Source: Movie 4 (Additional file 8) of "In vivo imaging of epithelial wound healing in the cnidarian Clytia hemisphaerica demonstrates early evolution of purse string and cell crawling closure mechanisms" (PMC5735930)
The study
The authors wound the exumbrella (upper bell surface) of live, transparent, 2–3 week old medusae and film the healing. This surface is a single layer of flat epithelial cells, about 50 µm across, lying on a basement membrane over the mesoglea (jelly). Wounds arise from handling or from gentle abrasion with a drawn glass pipette; animals are relaxed in tricaine and mounted under a cover slip.

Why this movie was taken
Wounding sometimes disconnects single cells or small groups from the sheet. Here a small cluster lies in the gap, separated from the sheets on either side. No drug treatment is mentioned. Single-panel DIC, with no fluorescent marker. Frames every 12–13 s, stated duration 17 min, no printed clock; the file has more distinct frames than this implies, so time per frame is unsure. Scale bar 50 µm. The specimen drifts somewhat, so position should be judged against a fixed mark such as a defect in the mesoglea.

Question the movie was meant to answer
How do cells detached from the sheet behave in shape, position and contact with other cells, compared with cells at the sheet edges?

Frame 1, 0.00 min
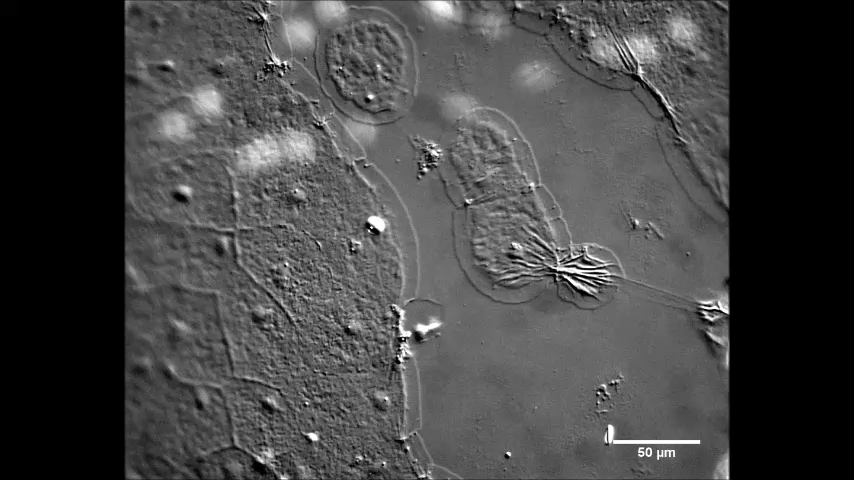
The exumbrella is a single sheet of flat epithelial cells on a basement membrane over the mesoglea, and a wound has exposed that substrate between two sheet margins. In an intact sheet, neighbours adhere on all sides; the thin junction lines within the left-hand sheet show this. In Clytia, exposed basement membrane appears to be enough to sustain lamellipodia, even without broken junctions, and an actomyosin cable lies at their base (PMC13329811). The movie asks what cells do when they lose the sheet itself.

Both margins already carry lamellipodia, seen as thin outlines lying ahead of the thicker, granular cell bodies. Near the left margin, a single round cell is ringed by lamella on nearly all sides, so protrusion does not require a place in the sheet. It is not quite alone: along its near flank the sheet's lamella already meets its own over roughly 20 µm. In the gap, a cluster of a few cells remains joined across internal junctions and confines its lamellae to its outer perimeter. Folds converge on one junctional point in the cluster, suggesting concentrated tension or compression there. Fine strands run from this end toward folded material near the right-hand sheet, so the cluster may still be tethered. One frame cannot show whether any edge is moving.

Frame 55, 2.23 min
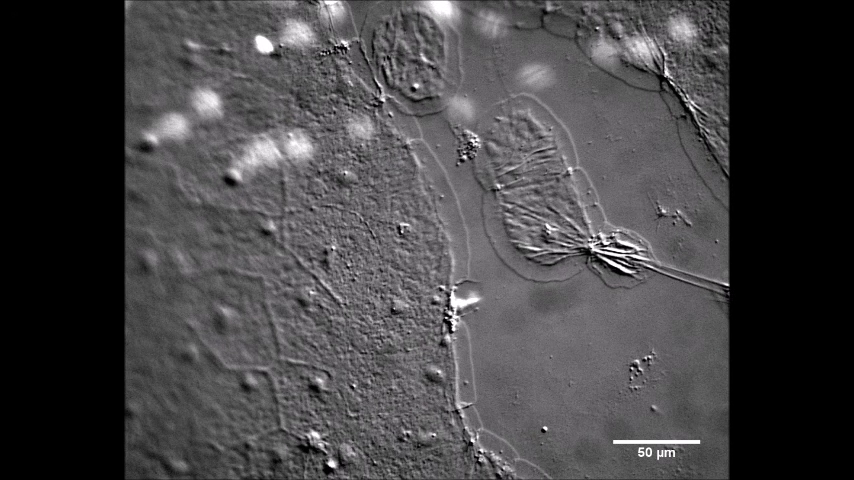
The left-hand sheet is crawling toward the detached cells while the substrate beneath the whole wound shortens. Two debris patches lying on open substrate draw from about 99 to 91 µm apart, so the jelly surface itself is shrinking, either because the bell is deforming or because the cells pull on it. The sheet-to-cluster gap falls from about 20 to 10 µm, but against the substrate right beside it the margin gains only about 5 µm; the rest of its approach toward distant debris comes with the shrinking substrate. Its granular cell bodies travel behind a lamella of roughly constant width, as expected if lamellipodia provide traction and intact junctions draw the following cells along.

The contact between the margin and the lone cell has lengthened and begun to thicken along the cell's near flank. This cell shifts about 3 µm against the adjacent substrate, so the sheet has done somewhat more of the approaching. Its far-side lamella persists, and whether a junction is forming cannot be seen.

The cluster largely holds its place, but its internal junction lengthens from about 38 to 42 µm while the substrate shrinks, as expected if opposing lamellae pull outward. Transverse folds extend into its upper cell, suggesting stretch along them. Folds sharpen together midway in the lone cell, cluster and sheet margin, so refocusing may exaggerate this tension. The cluster's tether still persists.

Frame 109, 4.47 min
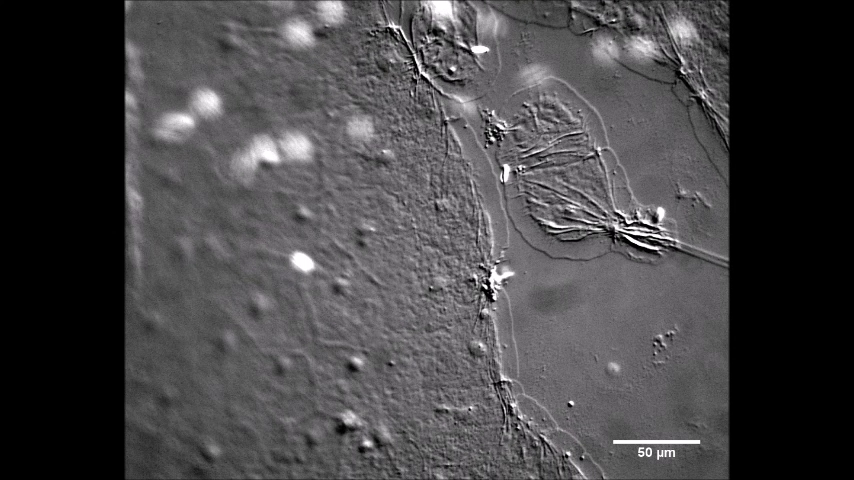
The left-hand sheet keeps crawling and its contact with the lone cell tightens. Against the substrate beside it, the margin advances about 6–7 µm behind a lamella of nearly unchanged width, so front and cell bodies remain coupled. The substrate itself goes on shortening, by about another 5 µm between the two debris patches. The lone cell moves roughly 4–5 µm the same way, somewhat more than before, and its boundary with the sheet becomes a thick, sharp ridge with fine pleats running back from it into the sheet. This suggests mechanical coupling under tension, probably through new adhesion, although pushing or overlap could also move it. In Clytia, actomyosin contraction follows where lamellipodia have met (PMC13329811), which fits a ridge forming first at the oldest contact. Its far-side lamella persists, as expected where it still faces bare substrate.

The cluster barely translocates, though its internal junction lengthens further, to about 45 µm, probably because its outward lamellae oppose one another and its tether still holds. The advancing sheet has largely closed the gap: its lamella now touches or nearly touches the cluster's facing lamella. Neither has visibly retracted, and DIC cannot tell abutting from overlapping edges. Folds along the rest of the sheet margin fade and return, so they may reflect refocusing rather than progressive contraction.

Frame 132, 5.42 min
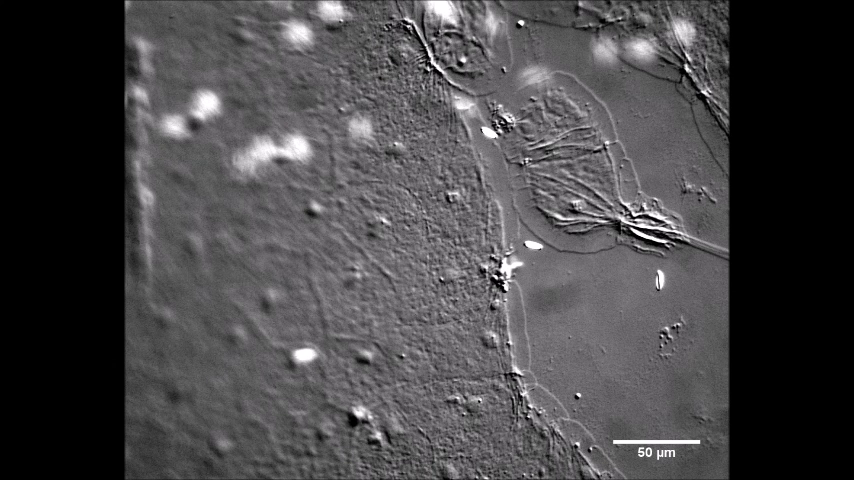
The left-hand sheet keeps crawling as a unit while the cluster stays put. The sheet margin gains about 2 µm against the substrate beside it in under a minute, close to its earlier pace, and its open stretch keeps a lamella of similar width. A cell-cell junction can now be followed back from a notch in this front, with separate lamellar arcs on either side. Marginal cells thus probably each extend their own protrusion while junctions coordinate their advance.

The cluster's internal junctions shift no more than about 1 µm, and its tether persists. Its lamella and the sheet's have now met: their two outlines become one thin line with a smooth band of lamella on either side. Neither band withdraws visibly, so the lamellae probably abut or overlap slightly. The cluster's folds vanish briefly with a focus change and return, so that is not relaxation.

The lone cell moves only 1–2 µm, no more than the adjoining sheet, so its coupling may be compliant, or the sheet may be pushing or overlapping it.

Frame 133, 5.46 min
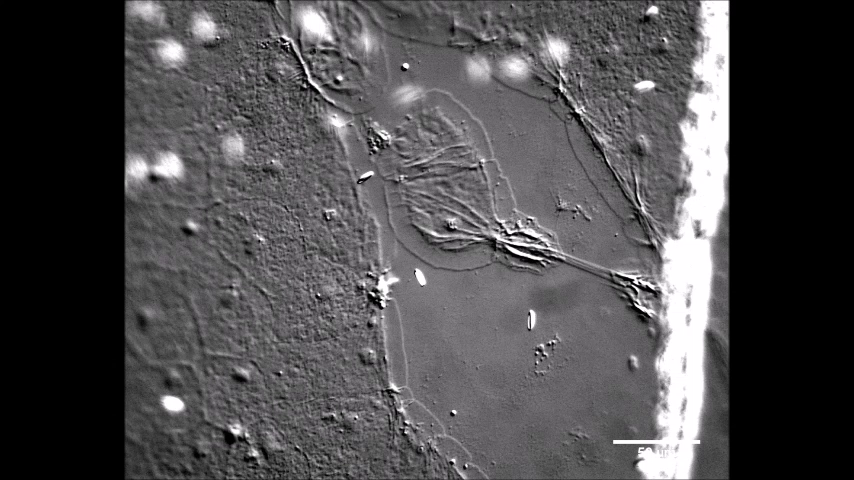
The cells barely change here; the field has been repositioned. Relative to granular debris on the substrate, the cluster's junctions stay within about 1 µm, and the left-hand sheet and lone cell shift by no more than 1–2 µm. The bright oval particles move differently from this debris, so they are probably loose and make poor reference marks.

The new view shows more of what holds the cluster. Its tapered end continues as a taut bundle of parallel strands, roughly 35 µm long, into a second folded patch beside the right-hand sheet. The straightness suggests tension, probably in stretched cell material left when the cluster tore away. A bright band hides the far end, so attachment to that sheet remains unproven.

The right-hand margin has its own lamella ahead of thick folds running along the edge, with smaller folds converging on them. That fits tension along the margin, perhaps from an actomyosin cable, although a curled or bunched cell edge would look similar. Where this sheet curves round beyond the cluster, its lamella already touches the far-side lamella of the lone cell, which therefore has neighbours on two flanks.

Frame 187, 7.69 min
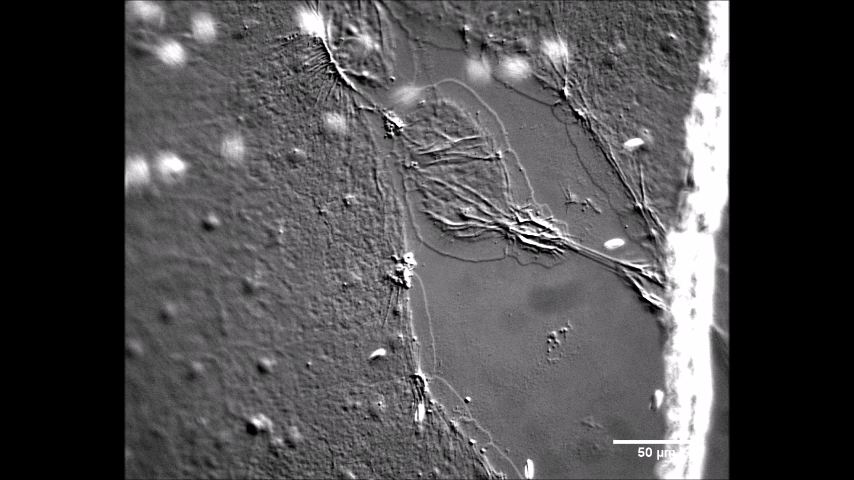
Both sheets are closing in, and the lone cell is now linked to everything around it. The lone cell's far lamella has met the cluster's, so their outlines join, while the right-hand sheet's lamella zips along its other flank; only a pocket of bare substrate is left between lone cell, cluster and right-hand sheet. Two pieces that had lost the sheet thus meet each other before either is enclosed. The left-hand margin gains about 3–4 µm against the substrate beside it, with its lamella still ahead, and the right-hand margin about 2–4 µm, while continued shrinkage of the substrate brings both farther in. The cluster's fold hub shifts little, so its opposing lamellae and tether probably still balance.

The left-hand sheet's pleats spread back from its ridge with the lone cell, and others fan from the junctional notch in its open front. Focus alters their clarity, but their spread suggests force reaching cells behind the edge. Either actomyosin contraction along the boundary gathers the sheet, or the lone cell and front pull it forward. This favours mechanical coupling to the lone cell over simple overlap, without proving a junction.

Where sheet and cluster meet, the single contact line stays and the granular bodies draw closer as the bands of lamella between them narrow, while the cluster's outer lamellae persist. That could be local retraction or overlap; fusion is not shown.

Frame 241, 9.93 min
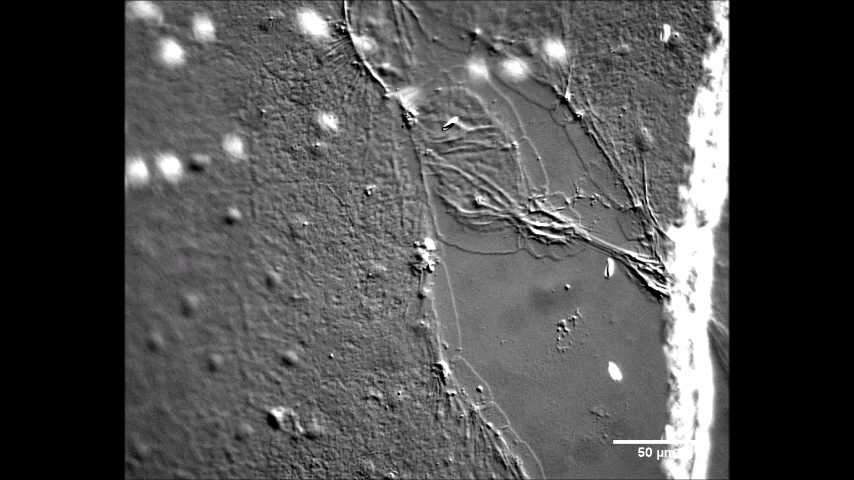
The upper part of the cluster has begun to shift with the closing sheets while its tapered end stays anchored. Relative to debris in the open gap, the left-hand sheet gains about 6 µm, with its lamella still ahead, while the right-hand margin advances roughly 8 µm. Both ends of the cluster's internal junction move about 3 µm toward the right-hand sheet and keep their spacing, but the fold hub moves only about 1 µm. The cluster has therefore stopped widening and is being displaced or swung about its tethered end. The left-hand sheet may be pushing or overlapping it, and the tether may be pulling. The tether region shortens by about 3 µm yet stays straight, consistent with contraction, elastic recoil or the shrinking substrate.

The cluster's lamella facing the left-hand sheet is now scarcely visible, and the line between them is sharpening, while its other lamellae persist. In Clytia, lamellipodia that run out of exposed basement membrane retract and contraction follows (PMC13329811), which fits this, although overlap remains possible. On the far side, cluster and right-hand lamellae converge on a chain of debris, but joining is not shown there.

The pocket between the lone cell, cluster and right-hand sheet shrinks as their lamellae advance into it. The lone cell appears narrower as the sheet boundary advances, so it may be compressed or overlapped, not simply carried.

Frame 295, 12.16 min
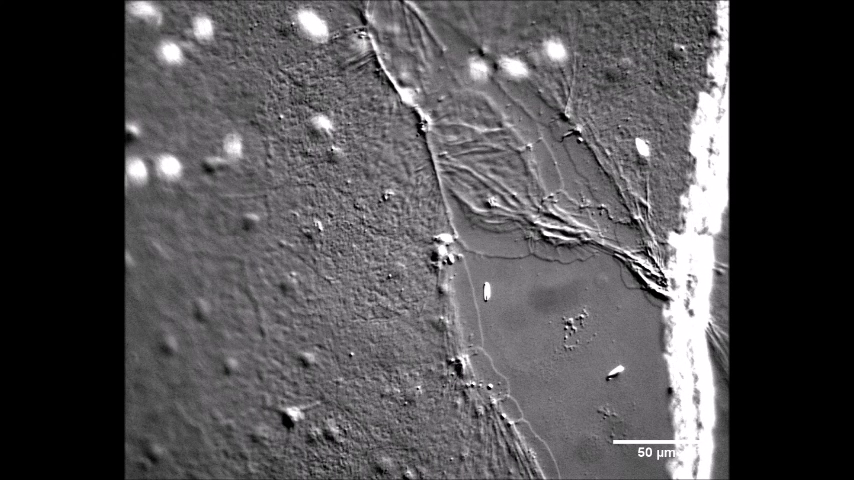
The detached cluster is now moving with the left-hand sheet, and its upper cell has met the right-hand sheet. Relative to debris in the open gap, the open left margin gains about 6–7 µm. Both ends of the cluster's internal junction shift about 4 µm the same way, and now the fold hub follows by about 3 µm, so the whole cluster is displaced. Its boundary with the left-hand sheet has become a thicker, straighter ridge, like the one that formed earlier against the lone cell. Each ridge appears minutes after lamellae first touch there, which fits contraction following contact; adhesion, pushing and overlap cannot be separated by DIC.

The right-hand margin advances roughly 9–10 µm. Beside the cluster's upper cell, the two lamella outlines have merged into a single line, and the pocket next to the lone cell has been covered as lamellae closed in from its sides. Beside the lower cell, both lamellae persist and the bare gap between them narrows from about 20 to 8 µm, so contact is spreading along the cluster like a zipper. The tether shortens by several micrometres and its strands look less taut, so it may be going slack as its ends approach, which weakens the case that it is actively pulling the cluster.

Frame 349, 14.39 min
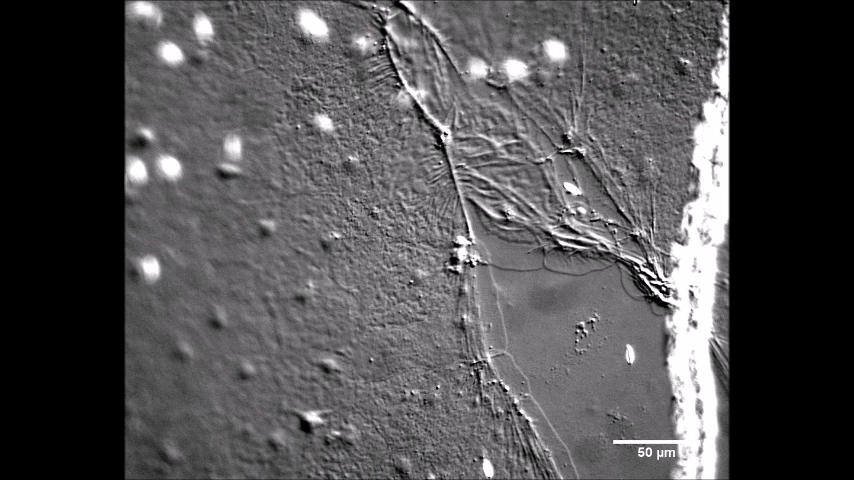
The cluster's lamella and the right-hand sheet's have now met along most of their shared front. Beside the lower cell their two outlines converge and merge into one thin line at about 13.5 min, completing the contact that began at the upper cell. The smooth strip still lying between the granular cell bodies is thus probably not bare substrate but the two thin lamellae, edge to edge. A strand also runs from the cluster's upper corner, where its two cells meet, to a nodal point on the right-hand margin, probably marking the point where their boundaries come together. Whether a junction has sealed along this line cannot be seen.

Relative to debris in the open gap, the left-hand margin gains about 5 µm, slower than before, and the cluster's internal junction moves about as far with it, while the fold hub moves only about 4 µm. The right-hand margin advances roughly 9–10 µm.

The lone cell now carries a ridge on its right-hand flank as well as its left, and narrows by several more micrometres, so it is squeezed or overlapped from both sides. The left-hand sheet's pleats sharpen along its boundaries with the cluster and lone cell, mostly perpendicular to these ridges. That pattern suggests gathering by actomyosin contraction, although forward pulling also fits. The cluster keeps its lamella where it still faces the larger gap.

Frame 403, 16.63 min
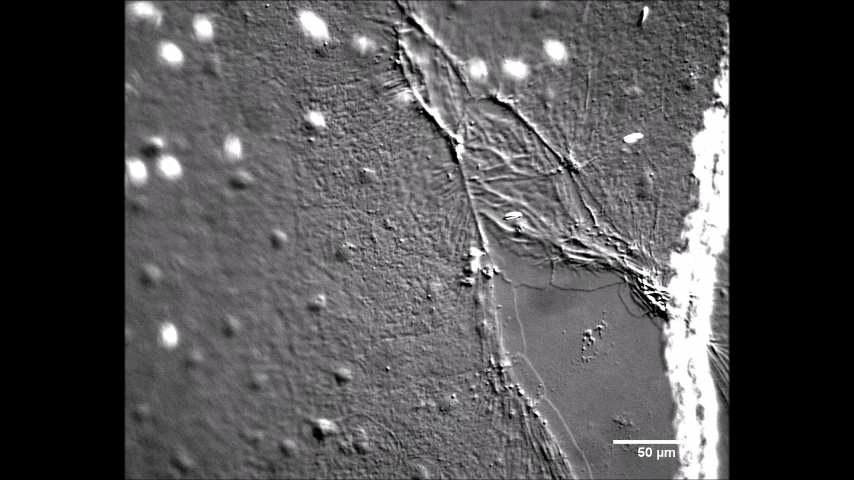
The cluster's contact with the right-hand sheet is tightening from a meeting of lamellae into a ridge. The strand seen earlier shortens, and its node draws in to the cluster's upper corner. From there a thick, straight ridge forms along the cluster's upper boundary, like the ridge on its other side, so lamellar contact again precedes gathering. Fine pleats radiate into the right-hand sheet from this node, consistent with tension reaching cells behind the edge. In this study's blebbistatin movie, met lamellae stay as flat bands around a thin line, which supports a myosin-dependent tightening here. DIC still cannot show whether a junction has sealed.

Relative to debris in the open gap, the right-hand margin advances about 6 µm and the left-hand margin 4–5 µm, both slower than before, while the cluster's internal junction shifts about 3–5 µm toward the right-hand sheet. The cluster is thus probably displaced mainly by its neighbours, though its own crawling may contribute. Beyond the node, the contact line beside the lower cell persists, and the band of right-hand lamella behind it roughly halves in width as that sheet's cell bodies catch up.

The cluster keeps its lamella facing the larger open gap, where its front now runs continuously between those of the left-hand sheet and the folded patch. It has in effect become part of the wound margin.

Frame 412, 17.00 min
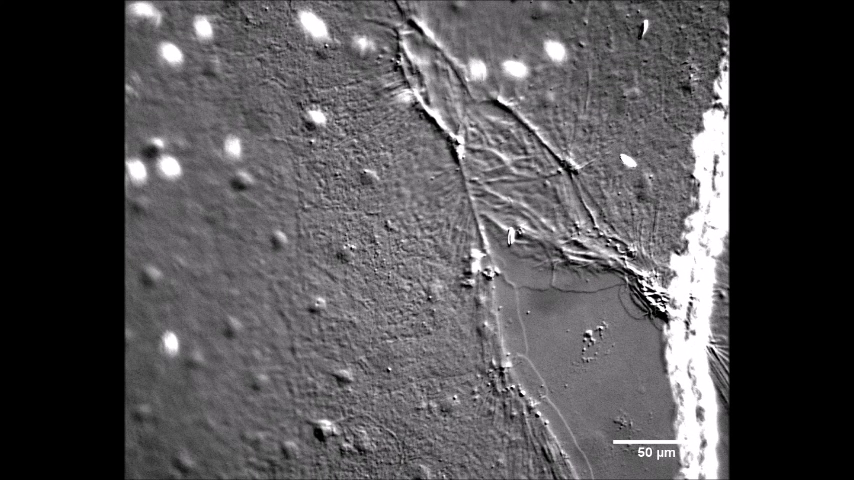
The cells barely change in this short interval: against the substrate debris, the left-hand front, the cluster's junctions and the node where the cluster meets the right-hand sheet shift by less than about 1 µm. At the recent pace little more would be expected, so this is not evidence that closure has stalled. The cluster's folds and the left-hand pleats soften together in one step while their layout stays the same, which points to refocusing rather than loss of tension.

The ridges bordering the cluster on both sides persist, so its contacts with the two sheets hold, though a sealed junction is still unproven. Beyond the node, the smooth strip with its single contact line remains, probably apposed lamellae still to be drawn together. The cluster keeps its lamella and internal junction line where it faces the larger gap, the only place where it still borders open substrate. Its cells therefore remain joined and protrusive, held between two sheets and the lone cell and unopposed on the remaining side.

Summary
The wounded epithelium closes as coherent sheets whose marginal cells extend lamellipodia over exposed substrate while junctions keep the following cells coupled. At 0.00 min, a lone cell carries lamella around nearly its whole perimeter, already touching the left-hand sheet's lamella on one flank, and a cluster, still joined internally, confines lamellae to its outer edge. Neither needs a place in the sheet to protrude. Until about 5.4 min the left-hand sheet advances roughly 2–3 µm/min against the substrate beside it, on the nominal time base, while the cluster widens but hardly translocates. The substrate itself shrinks meanwhile, so advances judged against distant debris look almost twice as fast.

Contacts form in sequence. The left-hand sheet's lamella meets the cluster's at about 4.5–5 min; the lone cell meets the right-hand sheet by 5.46 min and the cluster by 7.69 min. The right-hand sheet meets the cluster's upper cell by about 12 min and its lower cell at about 13.5 min. Minutes after lamellae meet, several of the contact lines tighten into ridges. From about 8 to 17 min the cluster shifts toward the right-hand sheet, its tapered end lagging at first. At 17.00 min it is held between both sheets and the lone cell, still protruding into the one remaining gap. Opposing protrusions, plus a tether, probably explain its early immobility; pushing, adhesion and its own crawling could all contribute to later displacement.

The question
The movie answers this largely. Detached cells protrude wherever they face bare substrate: nearly all around the lone cell, and around the cluster's perimeter (0.00 min). With free edges on opposite sides, the cluster spreads (its internal junction grows from about 38 to 48 µm by 5.46 min) rather than travels, whereas sheet-edge cells protrude forward and advance persistently. The lone cell moves with the sheet that touches it. Detached cells also contact each other (by 7.69 min) and then both sheets. At contacts the lamellae meet as one line, then narrow, and ridges form, while free edges stay protrusive (7.69–17.00 min). The cluster stays joined internally and its front becomes part of the wound margin. DIC cannot separate adhesion from overlap, show sealed junctions or measure force. The tether also means the cluster may never have been fully detached, and there is only one lone cell and one cluster.

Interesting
1. Each ridge forms only after lamellae have met, first at the lone cell (about 4 min), then left of the cluster (about 10–12 min), then right of it (about 15–16 min), with fine pleats roughly perpendicular to it. In Clytia, lamellipodia that run out of exposed basement membrane retract and actomyosin contraction follows (PMC13329811). Here this may happen locally while an open gap remains next door. The order is clear; the cause is uncertain. Imaging F-actin and myosin, laser-cutting a ridge and inhibiting myosin would test this.

2. The exposed substrate shrinks: two debris patches on it draw from about 99 to 85 µm apart by 5.42 min. Over the same period the cluster's tether shortens too, and by 14.39 min looks less taut. Cell traction could be pulling the basement membrane inward, or the bell could be deforming. The shortening is clear, its cause is not. Fiducial beads on the mesoglea, cutting the tether early and blocking traction would separate these.

3. The lone cell changes from round to a narrow lens between ridges (0.00, 14.39, 17.00 min). It could be squeezed, overlapped, or on its way to reintegration or extrusion. The narrowing is clear, the fate unknown. Mosaic membrane labelling, junction markers, confocal sections and longer filming would distinguish these.

